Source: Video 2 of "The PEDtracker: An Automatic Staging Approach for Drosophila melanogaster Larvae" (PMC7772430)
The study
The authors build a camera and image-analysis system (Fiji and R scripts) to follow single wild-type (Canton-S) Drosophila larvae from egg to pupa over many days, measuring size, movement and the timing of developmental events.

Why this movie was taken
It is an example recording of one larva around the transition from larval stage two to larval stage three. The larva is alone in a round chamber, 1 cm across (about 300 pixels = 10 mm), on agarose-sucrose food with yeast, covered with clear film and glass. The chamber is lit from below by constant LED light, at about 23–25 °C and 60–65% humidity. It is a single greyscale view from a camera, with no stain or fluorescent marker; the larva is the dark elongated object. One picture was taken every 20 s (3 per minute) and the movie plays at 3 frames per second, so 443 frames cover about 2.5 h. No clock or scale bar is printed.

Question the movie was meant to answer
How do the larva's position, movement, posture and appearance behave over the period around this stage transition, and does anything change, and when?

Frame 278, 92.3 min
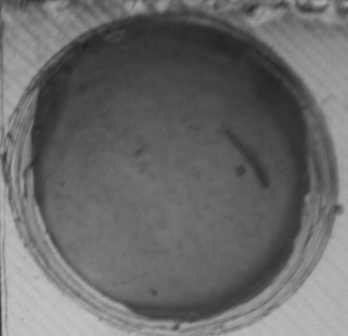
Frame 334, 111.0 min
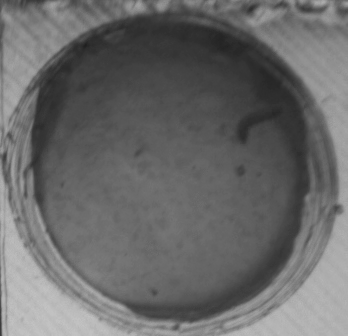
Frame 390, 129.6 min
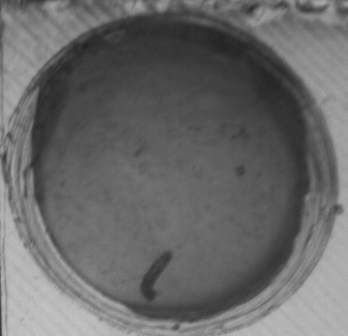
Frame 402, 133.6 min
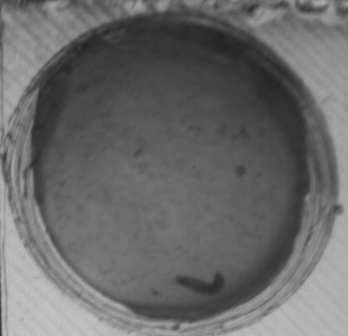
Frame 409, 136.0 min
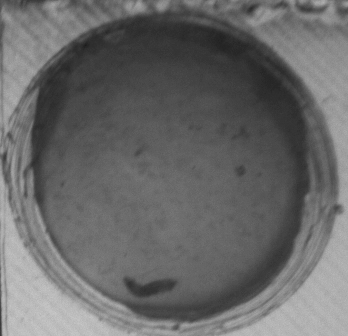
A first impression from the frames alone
The larva seems to shed in two steps, freeing the front at about 109 min but staying tethered at the rear until about 117 min. Seen: the larva pulls back and bends at about 109.3 min and its front is soon free and casting (111.0 and 113.3 min). Its rear stays within about 0.5 mm of the site until 116.6 min, joined at first by a thin strand. A lobed remnant then lies on the food in every later sheet frame (117.6-147.3 min) and is absent there before the rest. Established: at a larval moult the old mouthparts, the cuticle and the linings of the tracheae all have to come off. Inference: the delay of about 7 min may be the time needed to draw the old tracheal linings or posterior spiracles out, and the strand may be such a lining. Caveat: old debris lay close to the head's resting place from the start, so the small speck at 109.3 min is weaker evidence than the lobed remnant.

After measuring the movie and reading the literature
Moulting larva frees its head, then leaves skin
In both of the paper's moult movies (2 of 2 larvae) the larva pulls its head back from a speck or strand, stays beside it for about 5 to 8 minutes and leaves a new scrap that is most likely its cast skin, but the movies do not show that its rear was tied to the scrap.

A moulting fly larva must lose its old mouthparts, skin and tracheal linings. The first reader proposed that this larva freed its front at about 109 min but stayed tethered at the rear until about 117 min. The freeing of the head and the new scrap hold up; the tether does not.

The deciding tests came out against the tether. In Video 2 there is real dark material between rear and speck at 111.3-113.3 min (-7.9, SD 0.37), but the place stays just as dark after the rear has moved away, and it is dark in the final scrap. In Video 1 the strand at the rear is no darker than the scrap later left there. Nor is lingering a safe sign. In Video 2 a 7-min hold of one body end is matched in only 1 of 145 earlier windows and 0 of 90 others, about ten independent windows. But 5-min holds match 9 of 145, and in Video 1 as many as 36 of 113 and 16 of 96 other windows are as tight.

What is seen is still clear. At 109.3 min the head is drawn back and a new speck lies where it had been. By 110.0 min the larva has advanced about one body length, so the rear lies by the speck. A second lobe appears near the rear and changes place by 115.7 min. At 117.7 min the larva is clear of a three-lobed scrap 0.8 mm long, about five times stronger than any other new mark. Video 1 shows the same order at the earlier moult, over about 5 min, with a much fainter scrap. So the order is seen in 2 of 2 larvae.

The scrap is best read as the cast skin, its speck being the anchored front; this is inferred, since nothing was recovered. The larva may be held at the rear, or may already be free and resting or probing beside its skin. What the strand is made of, and what sets the delay, are untested.

The source paper reports the rests, gives about 5 min for main ecdysis and plots activity; I found no cast skin or lag described. The nearest paper opened describes the forward escape that ends the second larval moult. What remains new is a timing of about 5 and 8 min from head release to departure in two larvae. The classic behavioural papers could not be read. The result is mostly ordinary ecdysis, seen at low magnification.

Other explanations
1. The skin is already free at about 110 min and the larva rests, probes or feeds beside it: about 0.5. For: the strand is no darker than the scrap lying there later; stays as tight occur in 36 of 113 and 16 of 96 other windows in Video 1; the head reaches the scrap at frame 346. Against: the lobe still moves at frames 342-348, and a 7-min hold is rare in Video 2.

2. The rear is held by body-wall skin, not tracheal lining: about 0.25. Not separable at this resolution and one frame per 20 s.

3. Frass or moved food: about 0.05. For: small marks change elsewhere too (403 for the next one), and the Video 1 scrap is faint. Against: the first speck appears at the head, and the scrap lies at the moult site in 2 of 2 movies.

4. Old debris or a recording artefact: under 0.02. No repeated frames in Video 2; scrap absent before and stable after.

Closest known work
Nearest opened: PMC2942807 (passages). The third-instar larva breaks through the old cuticle with a 'thrusting forward escape' motion (citing Park 2002). Same: forward move at 109.7-110.0 min in the L2-L3 moult. Differs: the passages treat this as the end of ecdysis and give no stay beside the skin. Left as new: only the timing of about 5 and 8 min from head release to departure, in 2 larvae.

PMC12393706 (passages): L1-L2 ecdysis scored from biting to the final backward thrust, regardless of whether the skin is shed. Same: backward pull. Differs: removal of the skin is not timed in the passages read.

PMC7225733 (passages): mutants that carry out the motor patterns but fail to shed skin and mouth hooks. No timing of the rear.

PMC5572281 (passages): Bactrocera larvae after ETH knockdown with partly shed skin or retained mouth hooks; failure, not normal timing.

PMC4975476 (passages): tracheal growth; nothing on shedding behaviour there.

Park 2002 and Clark 2004 were not found in the open collection and not read; they may describe this last step.

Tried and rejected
- Old debris as the head speck: rejected by background subtraction.
- Ordinary mark turnover as the Video 2 scrap: rejected by non-moult intervals.
- My first reading that the strand shows a tether: withdrawn, because the same darkness remains when the rear has moved off.
- My first reading that lingering is rare: narrowed to 7-min windows in Video 2, because 5-min windows there match 9 of 145 times and Video 1 does not repeat it.
- Holding of any body part over one point: not specific, replaced by one body end.
- Head and tail identity at frames 341-347 is inferred from continuity between 20 s frames.
- Not possible here: recovery of the scrap for mouth hooks or tracheal lining, and close-up fast filming of the rear.

